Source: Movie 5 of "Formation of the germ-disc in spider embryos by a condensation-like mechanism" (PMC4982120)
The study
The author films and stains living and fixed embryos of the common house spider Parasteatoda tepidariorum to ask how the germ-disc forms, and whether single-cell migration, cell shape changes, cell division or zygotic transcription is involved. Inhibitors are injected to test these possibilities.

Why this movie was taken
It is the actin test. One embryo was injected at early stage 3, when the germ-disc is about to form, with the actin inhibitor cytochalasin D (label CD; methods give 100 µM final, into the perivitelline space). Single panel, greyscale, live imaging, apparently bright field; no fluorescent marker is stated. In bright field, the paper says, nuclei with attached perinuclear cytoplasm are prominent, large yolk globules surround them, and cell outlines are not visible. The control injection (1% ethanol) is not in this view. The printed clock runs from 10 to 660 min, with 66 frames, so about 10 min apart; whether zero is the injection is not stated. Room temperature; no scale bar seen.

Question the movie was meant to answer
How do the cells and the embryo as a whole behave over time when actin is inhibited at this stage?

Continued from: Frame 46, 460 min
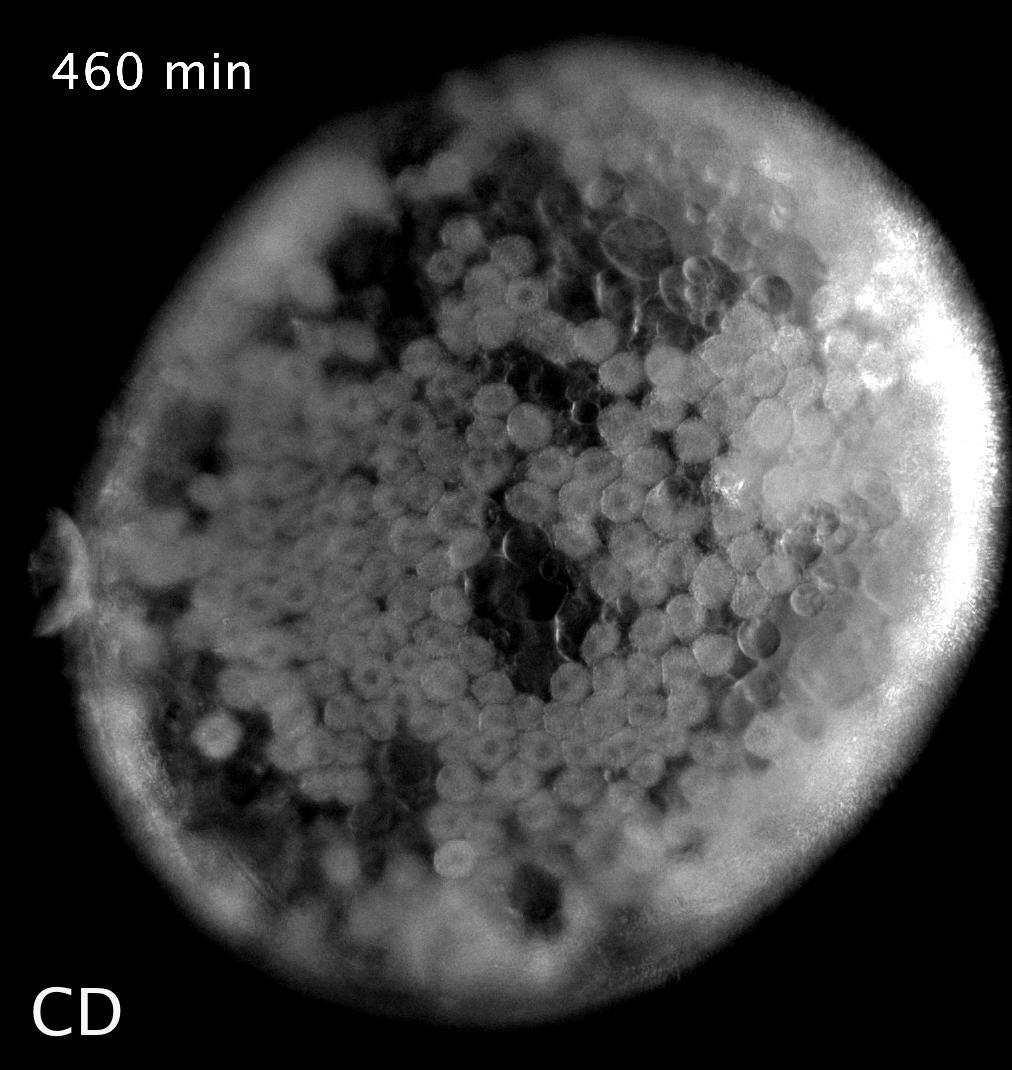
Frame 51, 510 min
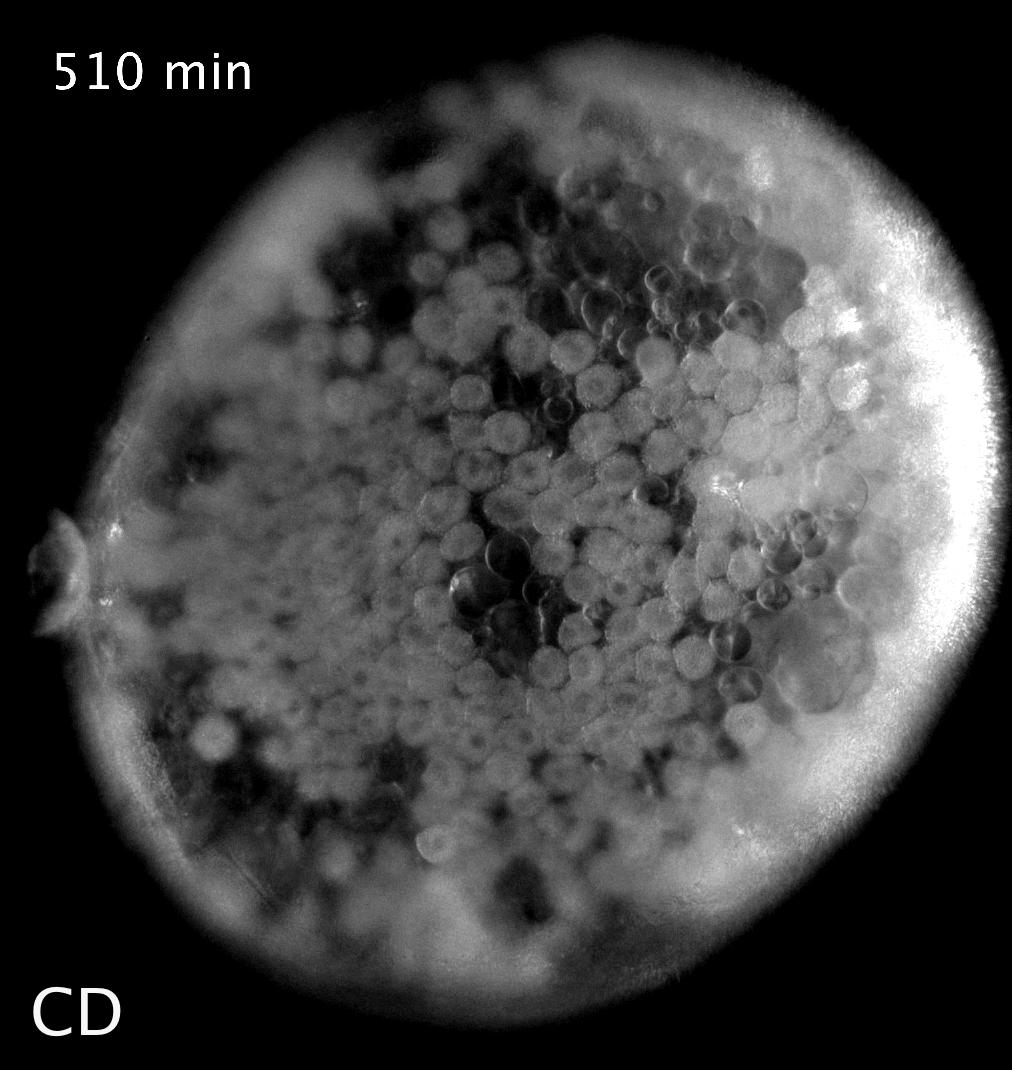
The cells keep converging at the same slow, graded pace, and yolk is now being uncovered behind them. Islands on the sparse side travel roughly two-thirds of an island's width past the stationary speckles, those beside the central gap about half, and the densest region barely moves. Large, smooth-edged yolk globules become visible in the territory behind the trailing islands. I had read bare yolk around the outer clusters as the layer parting, but some of it may simply be the expected counterpart of cells withdrawing toward one side, as in normal germ-disc formation. Some may also be yolk shed by cells, which this study reports for untreated embryos.

The central gap shortens as islands at its lower end close in, yet globules with crisp rims now fill it, probably pushed up or exposed as the surrounding layer compacts. The multilobed yolk group loosens into separate small globules, so yolk is not carried rigidly.

Neighbouring cells still largely keep their order, with no division wave. The two-lobed island of the nine-island cluster draws into one outline with two nuclear centres by 500 min, and an island above the gap keeps two centres through 510 min, so these cells stay undivided. A collective pull remains likelier than individual crawling; whether residual actomyosin supplies it stays unresolved.

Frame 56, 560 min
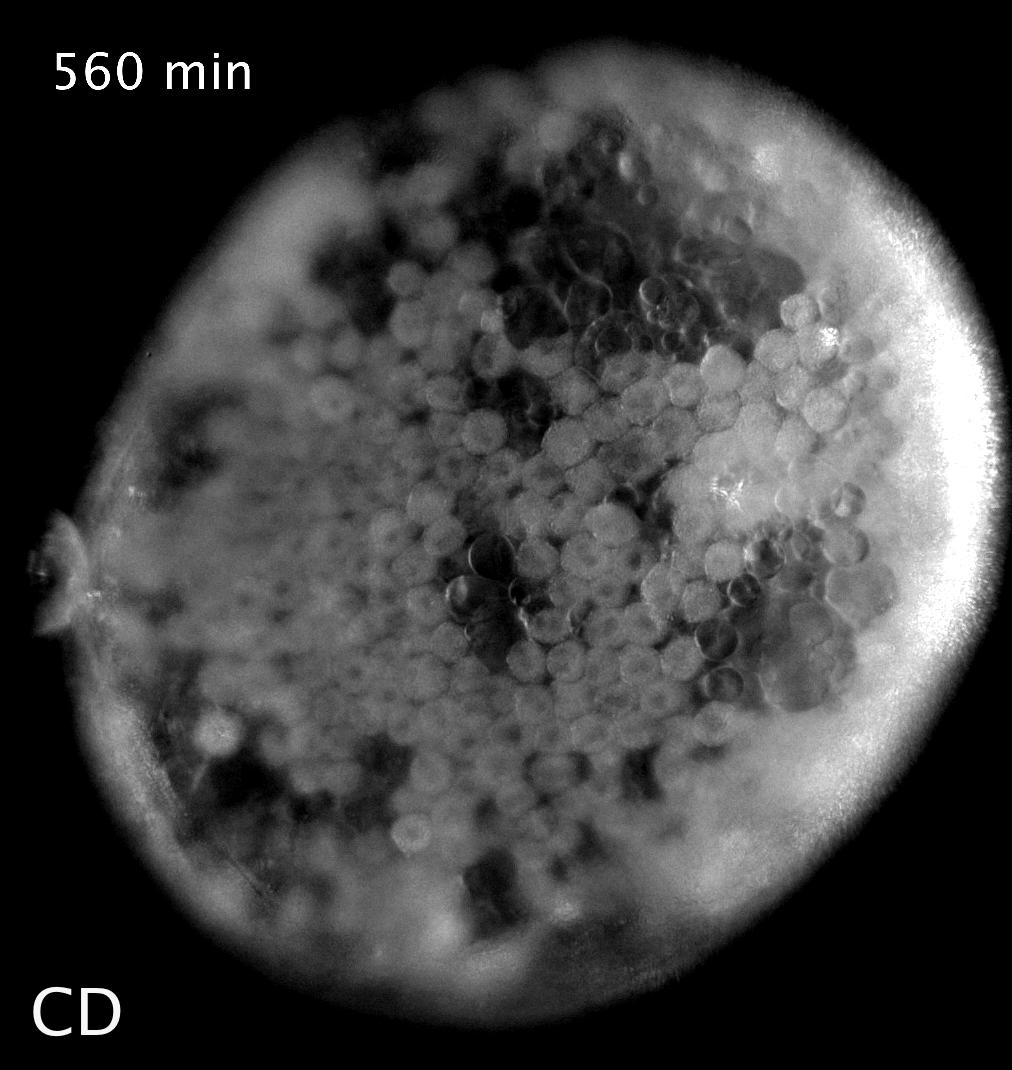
The cells keep withdrawing toward the dense region at the same slow, graded rate, and on the sparse side the trailing cells now make a more continuous border against exposed yolk. Islands there move about half to two-thirds of an island's width past the fixed speckles, while islands deep in the dense region hardly shift. Behind them the bare yolk spreads, with its globules rearranging and overlapping. This resembles the edge of a forming disc and strengthens the idea that much of this yolk is uncovered by cell withdrawal rather than by tearing.

Tearing is not excluded, however. The central gap narrows again as its sparse-side islands close in, but its globules remain exposed, and dark gaps along another margin of the field become clearer or wider. Compaction therefore proceeds without making an unbroken sheet. Neighbours still mostly keep their order and no division wave appears, so collective contraction, perhaps by residual actomyosin, remains plausible, with yolk flow an alternative.

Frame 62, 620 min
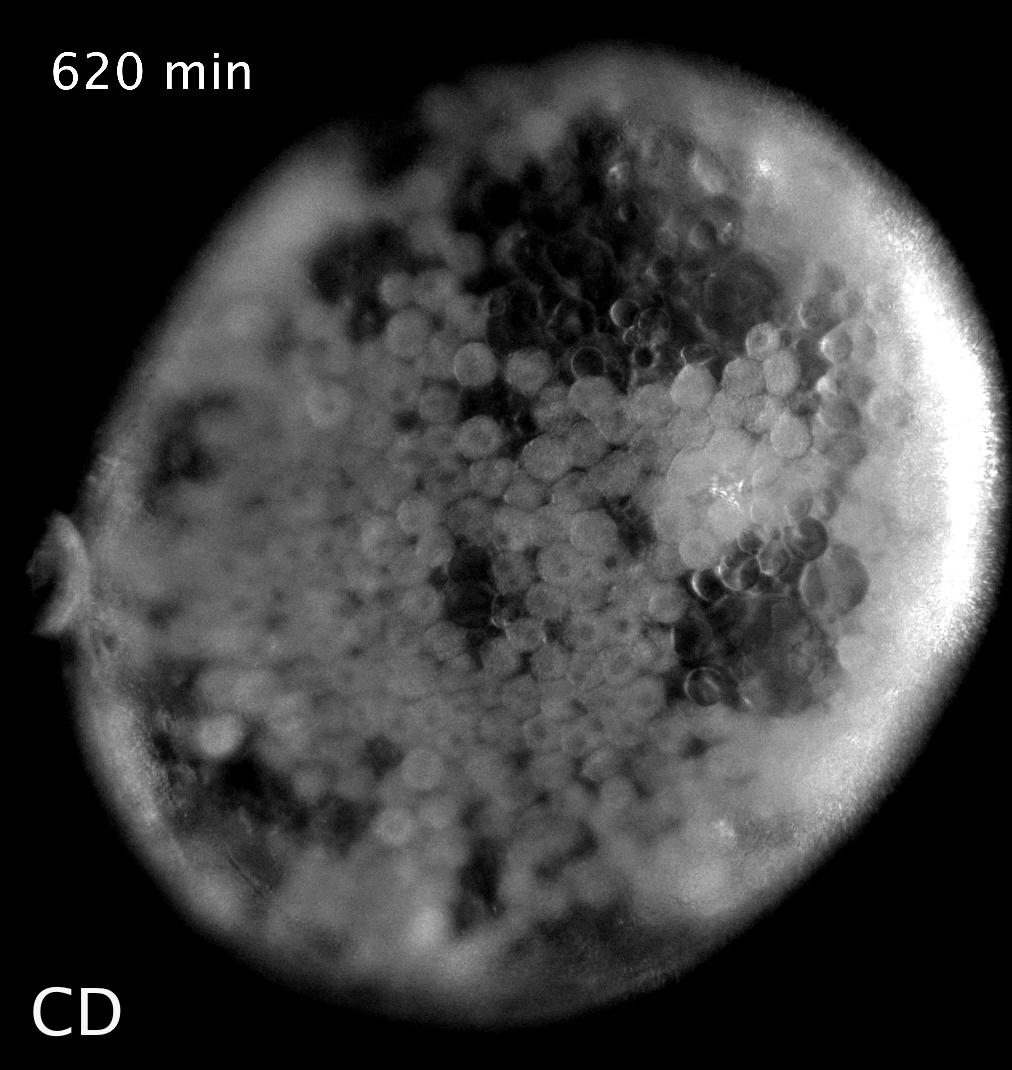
The cells are still withdrawing toward the dense region at an unhurried, graded pace. Trailing islands on the sparse side move about three-quarters to one island's width past the fixed speckles over this slightly longer interval, so the rate is much as before, while deep islands scarcely shift. Behind them more yolk is exposed, and refractile globules gather along the retreating border.

The central gap narrows further as islands close in from the sparse side, and its large globules lose their crisp rims, probably sinking or being covered. Some gaps near the lower margin also become smaller or fainter, so their earlier widening was not lasting. At the upper border, however, yolk reaches between islands that have drawn apart, so the layer still compacts without sealing everywhere.

Islands keep most of their neighbours and no division wave appears. This sustained collective shortening would fit residual actomyosin tension under incomplete inhibition, but yolk flow is not excluded, and without the control I cannot say how much the drug slows it.

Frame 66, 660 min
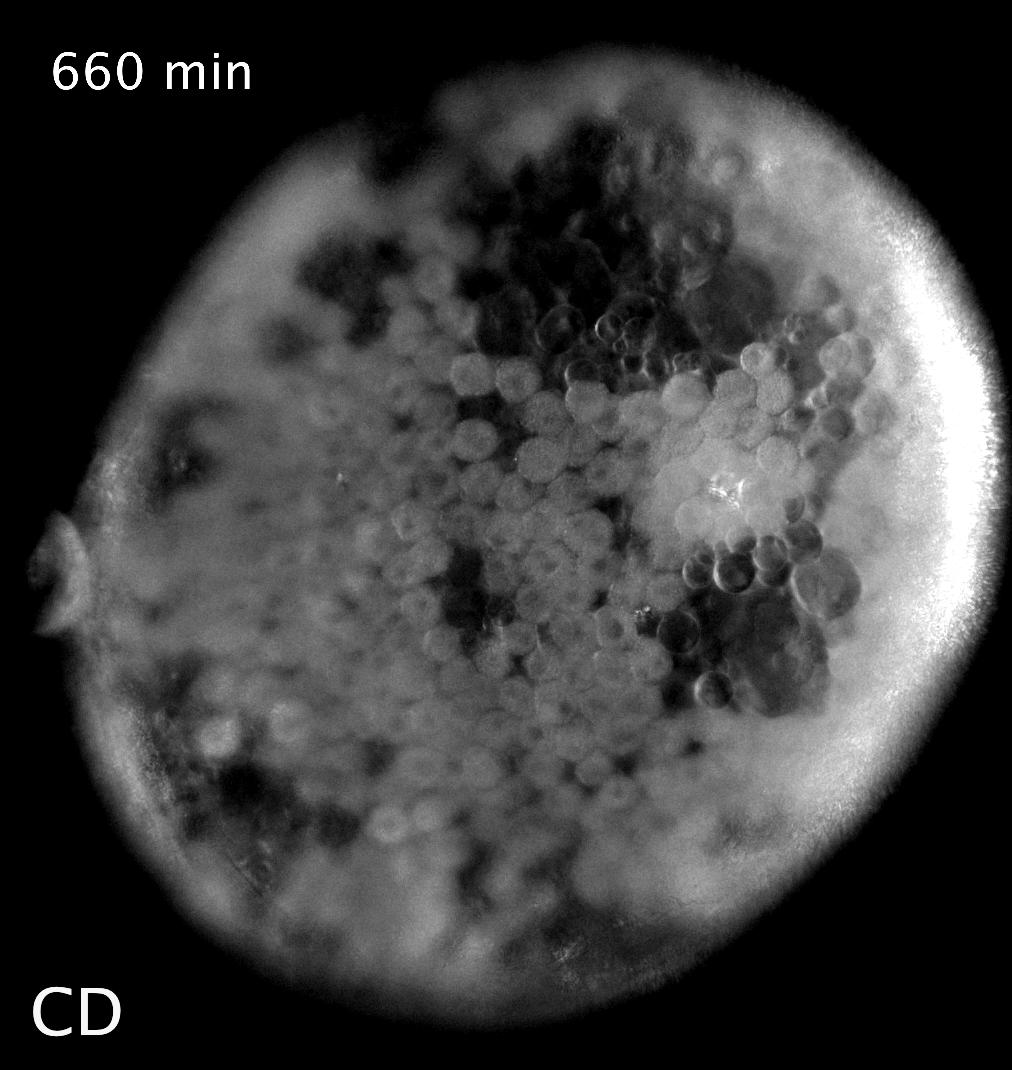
The cells are still withdrawing toward the dense region as the movie ends, but they have slowed and have not sealed into a continuous disc. Trailing islands on the sparse side move only about a quarter to one third of an island's width past the fixed speckles in 40 min, roughly half the previous rate, while deep islands barely move. They keep their neighbours, and no division wave appears.

The central yolk gap keeps shrinking, by roughly a fifth, and a smaller gap beside the paler cluster also shrinks, so gaps can still close, only slowly. At the outer yolk patch, globules become rounder and more distinct along the cell border, so yolk rearranges as cells retreat. A small cluster of refractile granules appears at this border and persists; it could be yolk fragments or debris from a damaged cell.

Overall, this treated embryo achieves slow, collective but incomplete condensation. An untreated embryo filmed in this study goes from stage 3 to a continuous disc in roughly 6–7 h, so the gaps here after almost 11 h are unlikely to be merely early. Weak actomyosin tension, poor cohesion, or too few cells after failed divisions could explain them. Remaining actin activity was not measured, and the injected control is still needed.

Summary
The early spider embryo is a layer of yolk-rich cells, visible here as nuclei with perinuclear cytoplasm, which normally concentrates on one side as the germ-disc. In this cytochalasin D-treated embryo two processes run side by side. First, cells divide but fail to separate: islands lengthen and split, then rejoin into one outline, often with two nuclear centres. This passes through local patches at 10–190 min, returns in the dense centre at about 260–350 min, and affects single islands at 360–510 min, never as an embryo-wide wave. Second, the layer condenses. A weak inward drift at 10–100 min gives way to steady movement of sparse-side islands at about 0.7–0.9 island widths per hour, halving near the end. Movement is graded, with islands in the dense region hardly moving, and neighbours mostly keep their order, which suggests collective shortening of the layer rather than individual crawling. Islands touch widely by 250–300 min, and from about 510 min a border faces exposed yolk. The central yolk gap keeps its area to about 350 min, then shrinks to less than half without closing. Incompletely blocked actomyosin could supply the pull; yolk flow could too.

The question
The movie answers the question partly. With the inhibitor present, cells fail to complete division, which indicates that the drug reaches actin, yet the layer still draws together from about 100 min and keeps withdrawing from the yolk to 660 min. It ends as a crowded but gapped field rather than a continuous disc in this view. In an untreated film of this study a closed disc forms roughly 6–7 h after stage 3 begins, so closure looks impaired rather than merely early. Condensation is therefore not abolished here, but its completion or coherence is. The movie cannot show that actin is dispensable or that the drug causes the gaps: it shows one embryo from one side, without the injected control or a measure of remaining actin, and with uneven spacing already at 10 min. Loss of focus also hides the dense region late.

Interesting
1. Islands split and then rejoin; in one group four became eight small bodies and then four again by about 100 min. In untreated embryos of this study daughters stay apart. I am fairly sure that cytokinesis fails, less sure whether nuclei later fuse or only overlap, since two centres often become one. Membrane and nuclear markers followed live, with ethanol controls, would test it.

2. The central yolk gap survives hours of compaction. Adhesion or cortical continuity may be too weak to transmit tension, or failed divisions may leave too few cells to fill the surface. Its persistence is clear; its cause is a guess. Laser cuts beside and away from the gap, a dose series, cell counts, and actin and cadherin staining could separate these.

3. Round, refractile yolk globules gather at the retreating border, with some very large ones exposed (510–660 min). Untreated cells are reported in this study to extrude yolk as the disc forms, so this may be normal shedding, leakage from damaged cells, or mere uncovering. The accumulation is fairly certain, its origin is not. Membrane and yolk labelling, a cell-death dye and controls would distinguish these.

